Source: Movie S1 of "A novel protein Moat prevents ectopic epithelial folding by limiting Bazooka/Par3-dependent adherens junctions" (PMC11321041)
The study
The authors ask how levels of contractile myosin and of cell-cell adhesion (adherens junctions) are patterned across the ventral epithelium of early Drosophila embryos, and how this sets which cells fold. They compare wild-type embryos with mutants of a previously uncharacterized gene.

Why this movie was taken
It is the wild-type reference for the anterior end of the embryo, which includes the ectodermal anterior midgut primordium (ectoAMG) and the anterior part of the ventral furrow. The live embryo expresses E-Cad::GFP (grey), which marks spot adherens junctions as bright puncta and cell membranes as dim lines. The paper identifies autofluorescence from yolk vesicles in the matching figure. Embryos were mounted tilted so that the anterior quarter lay against the cover glass. Confocal stacks (1 µm steps, 37 µm deep) were taken every 30 s; how they were projected for the movie is not stated. The printed clock (hh:mm:ss) runs from 0 to 1 h 28 min. Single panel; scale bar 20 µm.

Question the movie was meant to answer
How do cells at the anterior ventral surface of a wild-type embryo move and change shape over time, and how does the E-Cad signal differ between regions?

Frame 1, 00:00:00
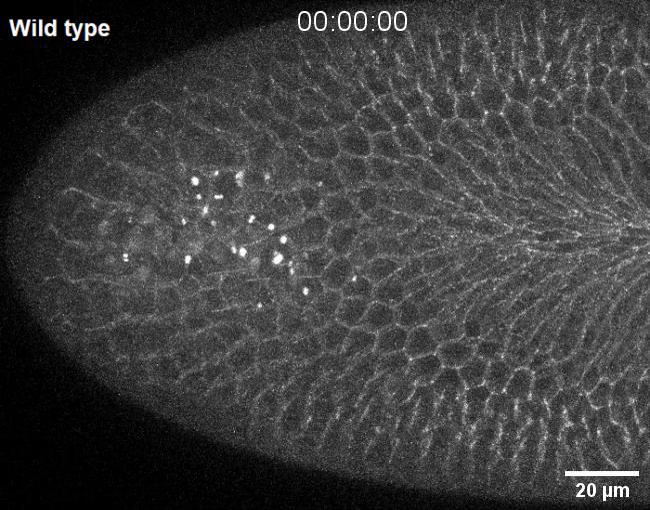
The early Drosophila embryo is a single epithelium around yolk, and E-Cad-based spot adherens junctions tie its cells together so that apical actomyosin pulling in one cell is transmitted to its neighbours. In the ventral mesoderm, other work shows that Twist and Snail drive Rho-dependent apical myosin contraction, which folds the sheet into the ventral furrow. Just anterior lies the ectoAMG, an ectodermal gut primordium. The movie asks how these neighbouring regions move and whether differences in their junctions accompany who folds and when.

Furrowing is already under way at the trunk end. Cells flanking the ventral midline are drawn into long, narrow shapes that converge on a closing seam, as expected if they are stretched passively by mesoderm pulling inward. The pull fades toward the head: cells ahead of the furrow's tip keep rounded, polygonal apices, and no fold is visible there. E-Cad puncta are clearest in the more lateral cells beside the furrow, while the anterior cells show mostly faint outlines, suggesting sparser spot junctions, although surface curvature and depth could also dim them. The intense, compact blobs in the anterior region do not follow cell borders and are probably autofluorescent yolk vesicles rather than junctions.

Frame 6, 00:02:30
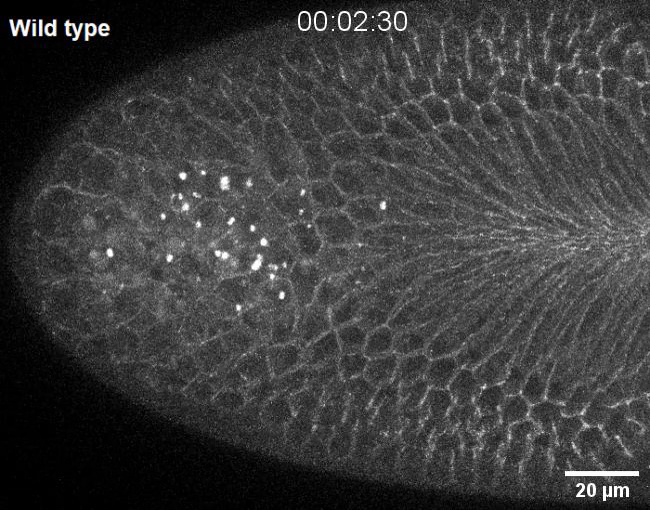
The mesoderm is still pulling its surroundings toward the ventral furrow, and the stretch now reaches further out and further toward the head. The slightly open seam has become a tight line of convergence. Cells beside it are longer and thinner, radiating from the midline like spokes, while more lateral cells stay polygonal and keep the clearest E-Cad puncta. Because the spokes all aim at the internalizing tissue, passive stretching transmitted through junctions is more likely than active shape change.

Ahead of the furrow tip, some cells widen their apices instead of constricting, so the presumptive ectoAMG region shows no sign of folding yet. Anterior cell outlines and the yolk vesicles shift about 3–6 µm steadily headward while the embryo's edge stays put, so this is internal movement rather than embryo drift. Yolk displaced by the furrow may be pushing forward, though the cause is not visible here.

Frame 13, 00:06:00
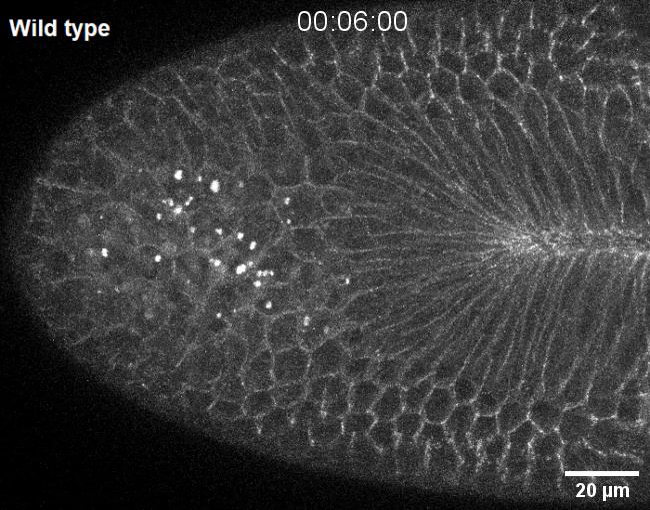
The ventral furrow is closing progressively toward the head. Its point of convergence lies more than 20 µm further forward, and behind it the seam has resolved into two parallel, E-Cad-rich lips. The raised signal probably reflects narrowed cells packing their junctions together at the midline, so it need not mean new E-Cad. As more mesoderm passes inside, the flanking cells stretch further: their spokes are longer and, behind the tip, lie nearly perpendicular to the midline. The lateral cells outside them keep their polygonal outlines and strong puncta.

Yolk vesicles near the furrow tip moved about 8 µm headward but those further forward only 2–4 µm. The seam outran both, so carriage by that flow alone is unlikely to explain its advance. The presumptive ectoAMG cells ahead still show no pit or cluster of constricted apices.

At the trunk-side edge, lateral cell borders on both flanks now lie along the body axis, perhaps pulled toward the cephalic furrow, which is not clearly visible.

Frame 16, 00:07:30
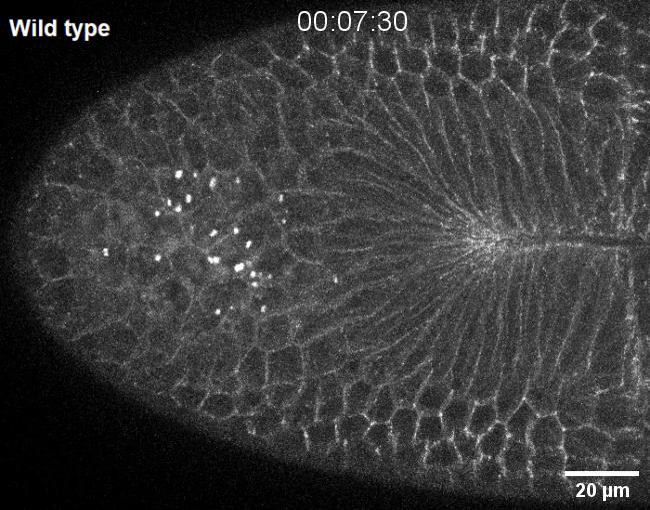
The ventral furrow keeps zipping closed toward the head. Its focus of convergence advances roughly 10 µm in 90 s, about 6 µm per minute, and the two E-Cad-rich lips behind it draw closer, leaving a thinner groove. Because cells enter the radial array in sequence as the focus approaches, and become near-perpendicular once it has passed, a wave of internalization along the midline fits better than one patch of tissue gliding forward. Yolk vesicles nearest the furrow shift only about 1.5–3 µm and the foremost barely move, supporting the earlier argument against simple carriage by flow.

Cells just ahead of the focus now lengthen and curve toward it, so tension is probably recruiting former polygons. The presumptive ectoAMG beyond still shows no pit.

At the trunk-side edge, an E-Cad-rich line crosses the body axis on both flanks. This is probably the front of the cephalic furrow, strengthening the earlier suggestion, though the fold itself is not resolved.

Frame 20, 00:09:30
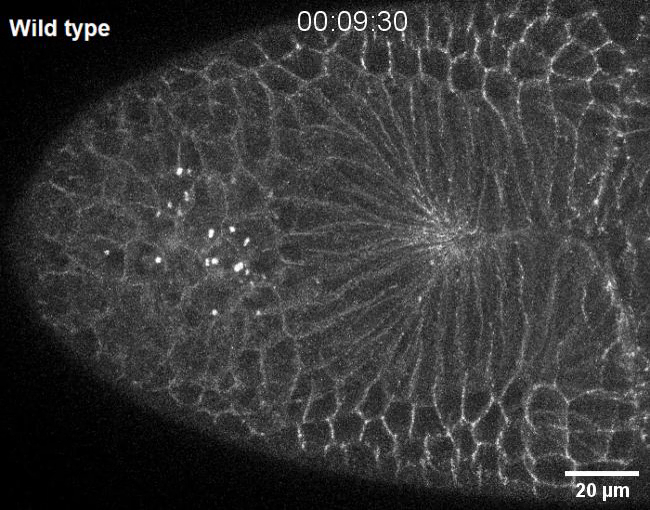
The ventral furrow is now sealing behind its advancing tip. At the trunk end the open groove between the E-Cad-rich lips has closed, leaving a faint single seam that fades away, probably because the lips have met and their junctions have lost alignment or sunk from view. The focus of convergence still moves headward, about 12 µm in 2 min, so the wave holds its pace of about 6 µm per minute. Yolk vesicles ahead barely move, so the advance still looks like progressive internalization.

The E-Cad-rich line across the trunk-side edge, previously almost transverse, bends headward at the midline into a chevron whose arms trail back along both flanks. Its medial tissue is therefore moving forward, either drawn by the furrow or pushed by converging trunk ectoderm; this view cannot separate these. The line still fits a cephalic furrow border, though no fold is resolved.

On one flank near this line, a stack of cells has enlarged and rounded, as expected on entry into cycle-14 mitosis. Radially stretched cells reach up to the presumptive ectoAMG, but cells there remain broad and show no pit.

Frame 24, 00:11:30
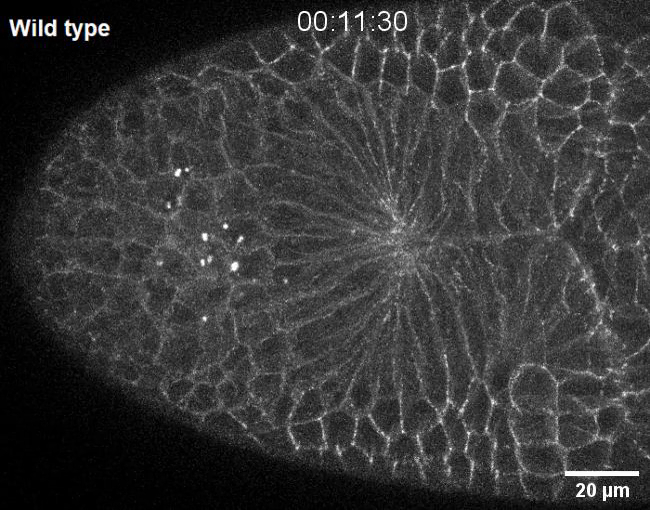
The ventral furrow keeps advancing headward, by about 12 µm in 2 min, as the ectoderm behind it comes together. At its tip, the crowded convergence point broadens across the midline, while a single E-Cad line now runs from there to the chevron's apex. The earlier faint seam therefore probably marked lips that had met but whose junctions were not yet aligned or in view, rather than a lasting loss of junctions.

Lateral cells on both flanks of this sealed stretch shift about 5–6 µm toward the midline and 3–6 µm headward. Most keep polygonal shapes and strong puncta, so the sheet is moving inward more than individual cells are deforming; the exception is the group of large, dome-shaped cells near the chevron, which stay rounded and are probably in early mitosis. The chevron moves headward by a similar few micrometres, so the tissue around the seam translates together, though whether it is pulled or pushed is still unclear.

Ahead, yolk vesicles move only 1–2 µm. Cells bordering the presumptive ectoAMG taper toward the focus, but cells further forward stay broad, with faint E-Cad and no pit.

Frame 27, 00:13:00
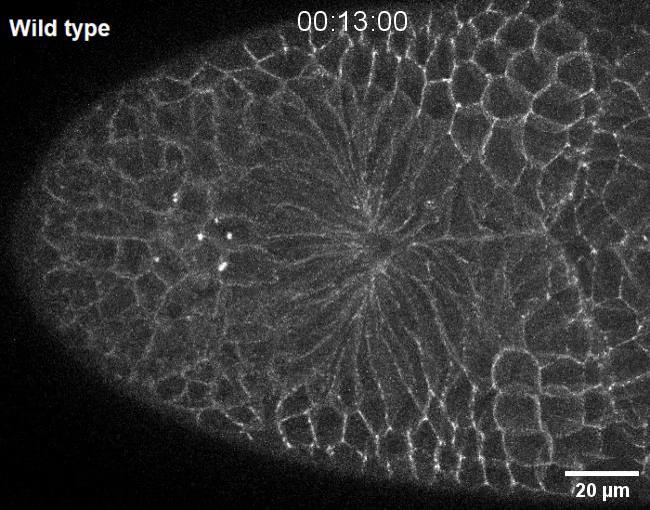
The ventral furrow is still progressing headward, but its advance is slowing: the focus moves about 5 µm in 90 s, roughly half its earlier rate. The crowded E-Cad signal there opens into a small dark hollow ringed by converging cell borders. The apices at the centre are probably dipping below the imaged surface, rather than losing their junctions.

Behind the hollow, the seam becomes sharper and continuous, forking around the tip like a closing zipper. This supports the earlier reading that the lips were meeting and aligning. Cells on both flanks travel another 4 µm or so inward and 3–6 µm headward with strong puncta, and most change shape little, while the stretched strip between them and the seam narrows. The chevron's apex moves headward by a similar amount, so the surrounding ectoderm is still translating as a connected sheet.

Yolk vesicles nearest the furrow move up to 3 µm headward and several fade, perhaps shifting in depth. The presumptive ectoAMG cells remain broad and faintly outlined, with no pit.

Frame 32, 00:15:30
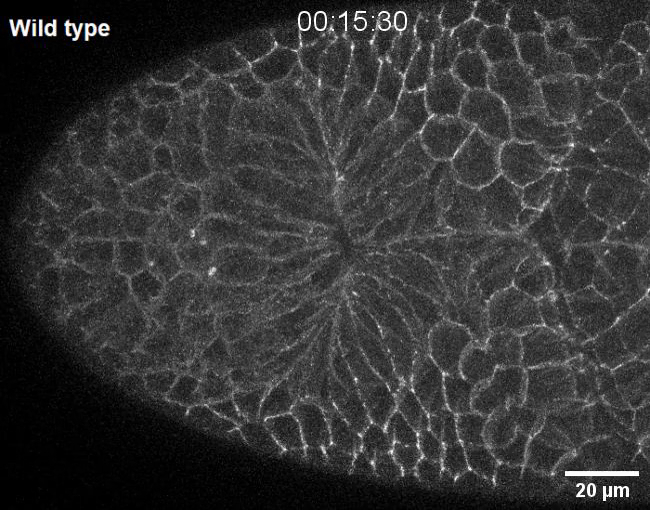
Epithelial cells beside the cephalic furrow region are now dividing. In a row of three neighbours on one flank, already large and rounded, outlines lengthen and notch into two-lobed profiles within about 2.5 min, as expected when an actomyosin ring pinches a cell during cytokinesis. Their near-synchrony fits a cycle-14 mitotic domain and strengthens the reading of the earlier rounding as mitotic. Large cells on the other flank also become rounder, probably entering mitosis. E-Cad still outlines the notched cells, so they appear to remain attached to neighbours.

The ventral furrow's focus advances about 8 µm headward, holding the reduced rate of roughly 3 µm per minute, and the chevron apex follows by about 6 µm. At the tip, cells from both sides now meet along a line crossing the midline, making a T with the seam behind; internalization may be spreading sideways as its advance slows. The presumptive ectoAMG cells remain broad, with no pit.

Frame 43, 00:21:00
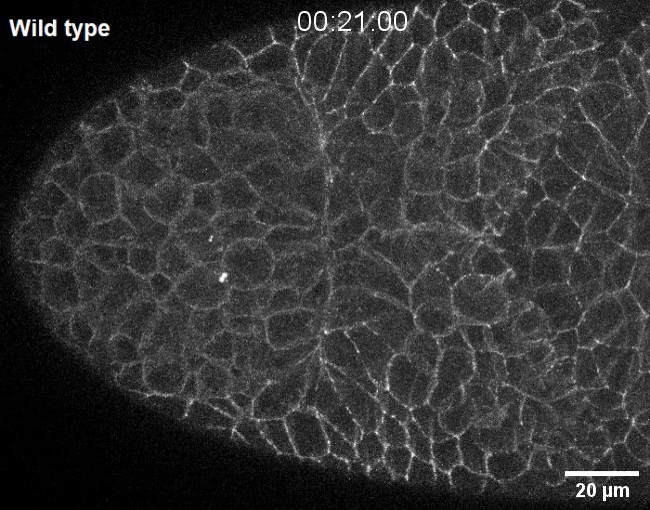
The ventral furrow's headward advance has nearly stalled, and its tip is reorganising into a transverse cleft. The dark hollow closes, and E-Cad borders join into a continuous line across the midline, extending the T seen earlier; this line shifts only about 5 µm headward in 5.5 min. The chevron apex still moves about 11 µm headward, so the midline seam between them shortens.

Around 18–19 min, the spokes ahead of the cleft give way to broad polygons. Some stretched cells may have entered the cleft, while others probably relaxed as pull eased or rounded for mitosis: large, round cells now appear well forward in the head, though no cytokinesis is resolved there. Residual spokes persist at the cleft's lateral ends. On the flanks, large round cells are replaced by smaller neighbours, supporting the earlier reading of division.

Yolk vesicles reverse, drifting about 3 µm toward the cleft. The presumptive ectoAMG still shows no separate pit, though the cleft may now be drawing at its edge.

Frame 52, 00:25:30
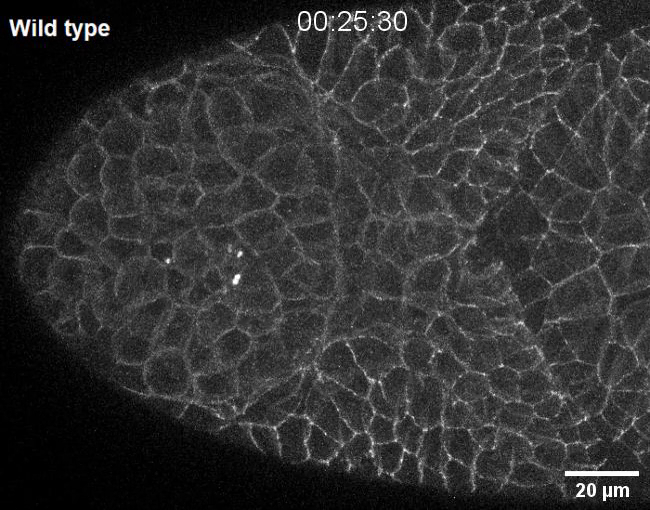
The midline folding has nearly come to rest, while the boundary between head and trunk becomes the most active place. The chevron apex moves only a few micrometres further headward. Along its arms, head-side cells narrow into crowded, streaky E-Cad profiles against broad trunk cells, and a dark gap widens at the apex. Cells there are probably dipping into a deepening cephalic furrow, although the fold's depth is not resolved and shadowing by overlying tissue could contribute.

The transverse cleft's sharp line blurs medially and shifts about 2–3 µm trunkward, while polygonal cells now sit on both sides. Its junctions may be sinking or losing tension and alignment. Converging cells persist at its lateral ends, so some pull probably remains there.

In the head, several large round cells give way to smaller neighbours, suggesting that divisions have spread forward. The main yolk vesicles drift another 3–4 µm trunkward. The presumptive ectoAMG includes some small apices, but these could be daughter cells; no pit is visible.

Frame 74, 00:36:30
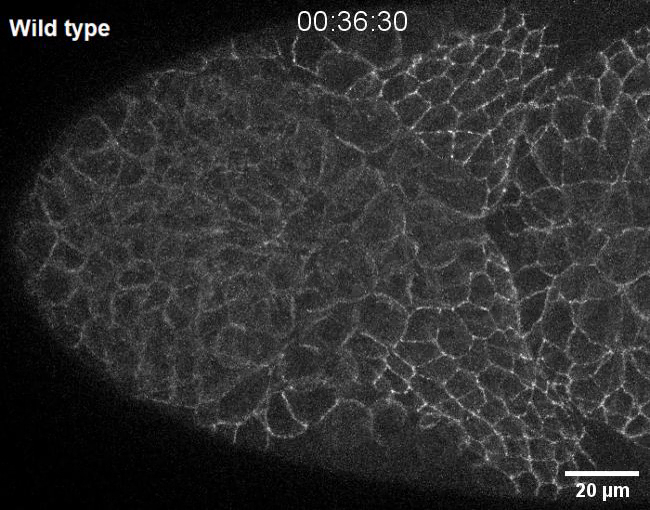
Mitosis is now remodelling much of the head epithelium as furrow-driven stretch fades. Beside the former cleft, a large cell rounds, lengthens and acquires a partition within several minutes, resolving the forward cytokinesis that was earlier only inferred. Elsewhere in the head, broad apices give way to many small, faint profiles, probably daughters. Large, dim round cells also replace E-Cad-rich neighbours on both flanks, consistent with paired cycle-14 mitotic domains. Mitotic rounding may dilute or weaken their spot junctions, but depth could contribute.

Between these cells and the cephalic furrow, small polygons keep strong E-Cad puncta, so the regional contrast sharpens. The dark gap at the chevron's apex narrows to a notch and its E-Cad borders become crisper, suggesting that head and trunk cells are meeting across the fold.

The transverse cleft and its spokes largely disappear, supporting tension loss or sinking. Yolk vesicles leave view only late. Presumptive ectoAMG cells show small, streaky profiles near the midline, but division could explain these; no clear pit is visible.

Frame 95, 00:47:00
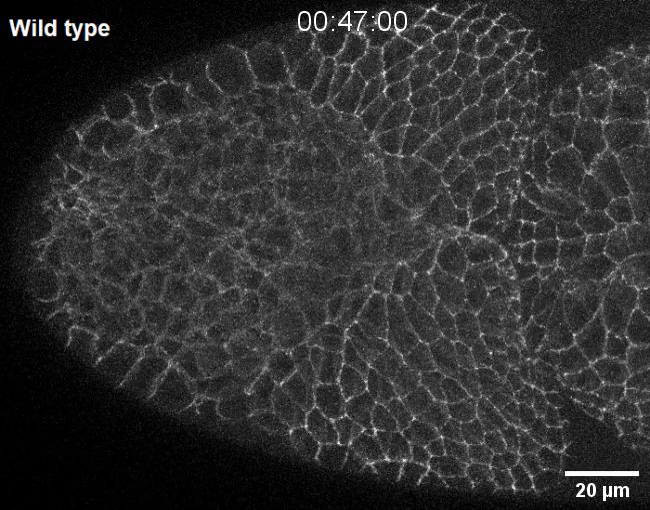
Lateral head cells are completing mitosis and rebuilding junctions while their sheets close in on the ventral midline. On both flanks, the large, dim round cells give way to smaller polygons with bright E-Cad borders, mostly from about 40 to 45 min. This recovery supports temporary weakening of junctions during mitosis, although a change in depth may contribute.

At the head–trunk boundary, the midline surface is spreading apart yet stays closed: head cells beside it travel 11–14 µm headward, trunk cells about 17 µm trunkward, and rows of small cells fill the former notch. Cells are therefore probably returning to the surface from the medial cephalic furrow, which is known to unfold without leaving a structure (PMC12527948). Lateral clefts remain.

The E-Cad-rich head territory consequently extends roughly 15 µm further headward, through this movement and signal recovery. It squeezes the dim medial tissue into a wedge, where lengthened flank cells angle toward it. Medial cells may be sinking or being drawn together; internalization itself is not resolved.

At the anterior pole, narrow E-Cad profiles progressively crowd together. Apical constriction is possible, but division or curvature could also explain them. The presumptive ectoAMG remains faintly outlined, with no clear pit.

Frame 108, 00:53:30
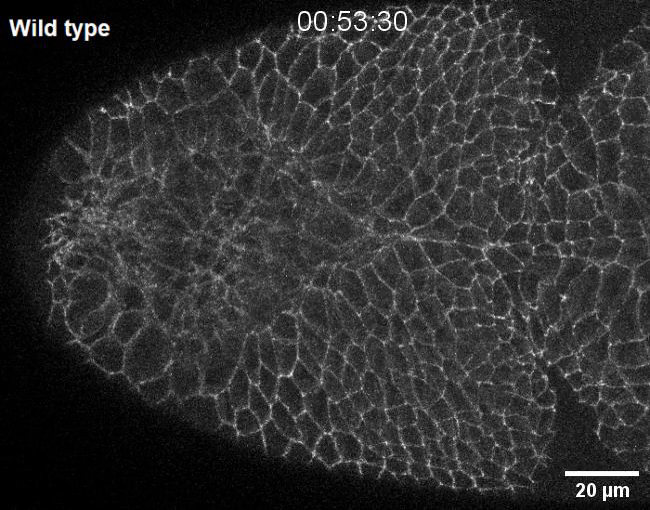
The head–trunk boundary is unfolding fastest now, and head ectoderm from the two flanks meets at the ventral midline ahead of it. Along the midline, head cells move about 16 µm headward and trunk cells about 16 µm trunkward in 6.5 min, with new small polygons appearing between them as a continuous sheet, so cells are probably surfacing from the medial cephalic furrow. The lateral clefts meanwhile widen.

The trunkward tip of the dim medial wedge withdraws roughly 20 µm headward, much of which this displacement can account for. In its place, an E-Cad-rich seam forms with flank cells directly on both sides. Cells at the tip lengthen and angle toward it, so medial cells that are sinking or converging are probably pulling as well; depth is not resolved.

Bright junctional borders reach further headward on both flanks, so movement and recovery continue. Large round cells still line one anterior margin, probably in mitosis.

At the anterior pole, narrow profiles gather into a brighter, fan-like cluster. Its position fits the stomodeum primordium, the future mouth opening, rather than the ectoAMG, and local constriction becomes more plausible. Streaky convergence also appears in the dim medial tissue, the presumptive ectoAMG, but no open pit is visible.

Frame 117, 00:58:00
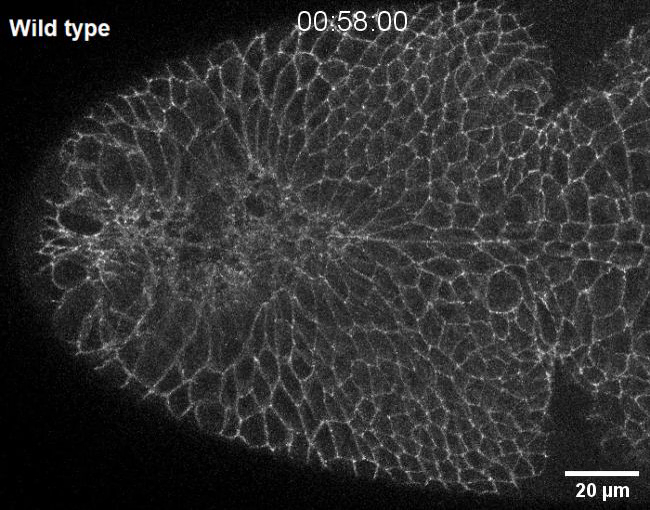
The ventral ectoderm around the dim medial tissue is now under radial pull, the clearest sign yet that tissue in the presumptive ectoAMG region is being drawn in. Flank cells lengthen toward it from both sides and from behind, resembling the earlier mesodermal spokes, while its trunkward tip retreats another 10–15 µm headward and leaves a longer, straighter midline seam. Inside the spokes, faint outlines give way to a fine mesh of E-Cad puncta and small profiles, as expected if apices constrict and crowd their junctions. The spokes argue for pull from this centre, but head cells in front of the head–trunk boundary still move 3–8 µm headward as trunk cells move about 5 µm the other way, so a weakening push from unfolding tissue probably helps. Inward movement is not resolved and no broad pit is open.

The E-Cad-rich polar cluster, probably the stomodeum primordium, comes fully into view and moves about 10 µm trunkward. Large round cells along the anterior margins give way to narrower profiles, while others appear beside this cluster, probably rounding for division. One cell behind the tip also rounds up yet keeps a bright E-Cad outline, so mitosis does not always dim junctions.

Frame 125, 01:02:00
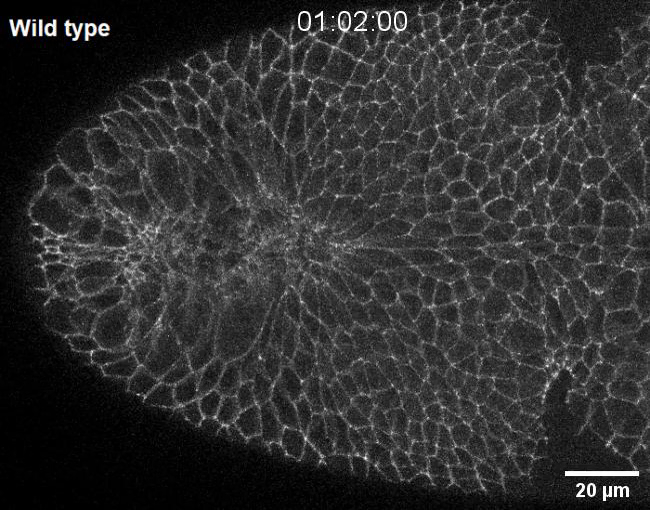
Two neighbouring primordia now draw in the head ectoderm: the presumptive ectoAMG, seen as a mesh of small apices, and at its headward side a bright E-Cad cluster that is probably the stomodeum. Cells of the bright cluster move 6–7 µm trunkward, and spokes on one flank come about 5 µm nearer the midline, so the mesh shrinks from the pole and flanks. Narrow polar cells form thin files aimed at the cluster, as expected if the stomodeal cells constrict and pull, although stretch from the ectoAMG could add to this. The mesh blurs as it shrinks, so apices may be sinking, but no open pit is resolved.

The mesh's trunkward tip stops retreating just as spreading across the head–trunk boundary nearly ends, which suggests that tissue unfolding there had been helping to push it. Both lateral clefts begin to shrink.

Fresh cells appear at the anterior margin, probably drawn over the pole. Beside the polar files, a large round cell is replaced within about 2 min by two smaller neighbours, supporting the earlier reading of rounding for division. Cell division therefore continues next to the contracting tissue and may ease its stretch.

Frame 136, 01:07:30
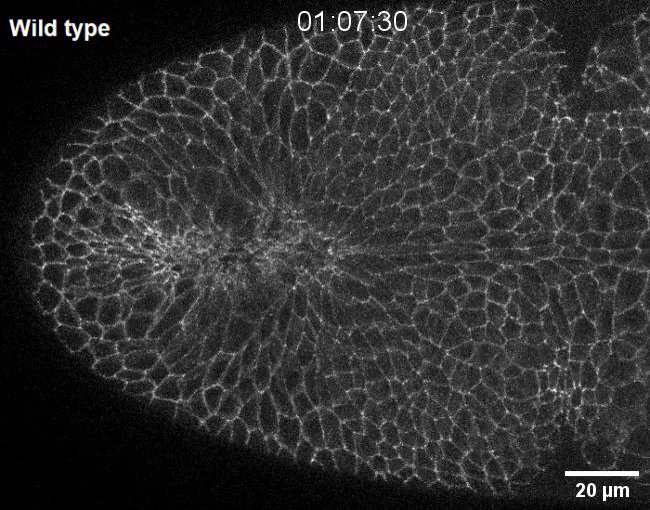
The stomodeum primordium is closing on the presumptive ectoAMG, compressing both into a strip along the midline. The bright, E-Cad-rich stomodeal cluster moves another 9 µm or so trunkward while the rear tip of the ectoAMG mesh barely shifts, so nearly all the shortening comes from the head side. Within the cluster E-Cad signal is stronger than in the ectoAMG mesh behind it; more junctional material or tighter apical packing could each explain this. Small dark patches between the two may be dipping apices, but no open pit is resolved.

Polar cells are carried about 12 µm trunkward and new polygons occupy the pole behind them, supporting movement over it. Several large round cells beside the files are replaced by smaller, crisply outlined neighbours within minutes, so division and junction recovery accompany the pull.

Behind the rear tip, midline cells lengthen along the body axis, suggesting that tension spreads trunkward. On one flank, the medial end of the lateral cleft retreats outward by roughly 15 µm, and bright E-Cad puncta appear where it had gaped. Head and trunk cells are meeting there, or hidden cells are resurfacing, continuing the closure that began minutes earlier.

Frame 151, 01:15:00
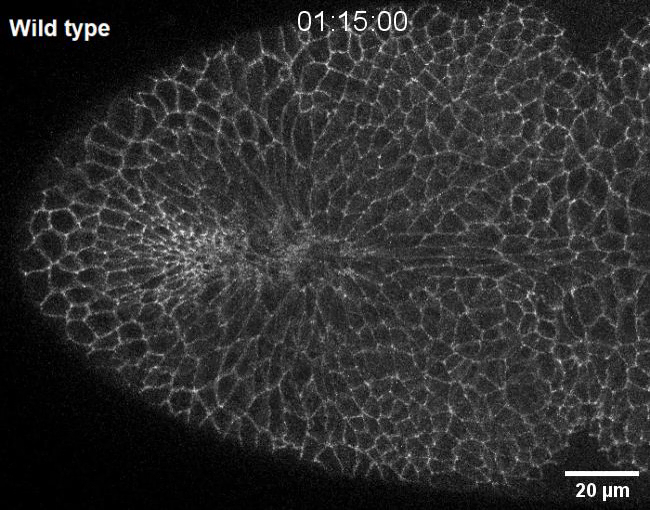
The presumptive ectoAMG is probably starting to dip inward while the stomodeum primordium advances on it. The E-Cad-rich stomodeal cluster moves roughly 9 µm trunkward; the rear end of the ectoAMG moves 3–4 µm the same way, together with the midline ectoderm behind it, so the strip shortens by only about 5 µm. Between the dense stomodeal cluster and the rear, ectoAMG mesh, a small dark hollow persists over the last several minutes, and a second dark patch appears in the ectoAMG nearer the rear by the end. Apices there are probably dipping below the imaged depth, although faint junctional E-Cad could also look dark.

Polar cells narrow progressively toward the cluster, forming a more symmetrical fan with its smallest, most crowded profiles nearest the hollow. Broad cells still occupy the pole behind them, so the sheet keeps supplying tissue. Large round cells beside the fan give way to small or elongated profiles, probably daughters that then stretch. Elongation also spreads among flank and midline cells behind the tip.

At the head–trunk boundary, both lateral clefts shrink a little further and polygonal cells now bridge much of their former span. This fits hidden cells returning to the surface as the cephalic furrow unfolds laterally, after its medial part.

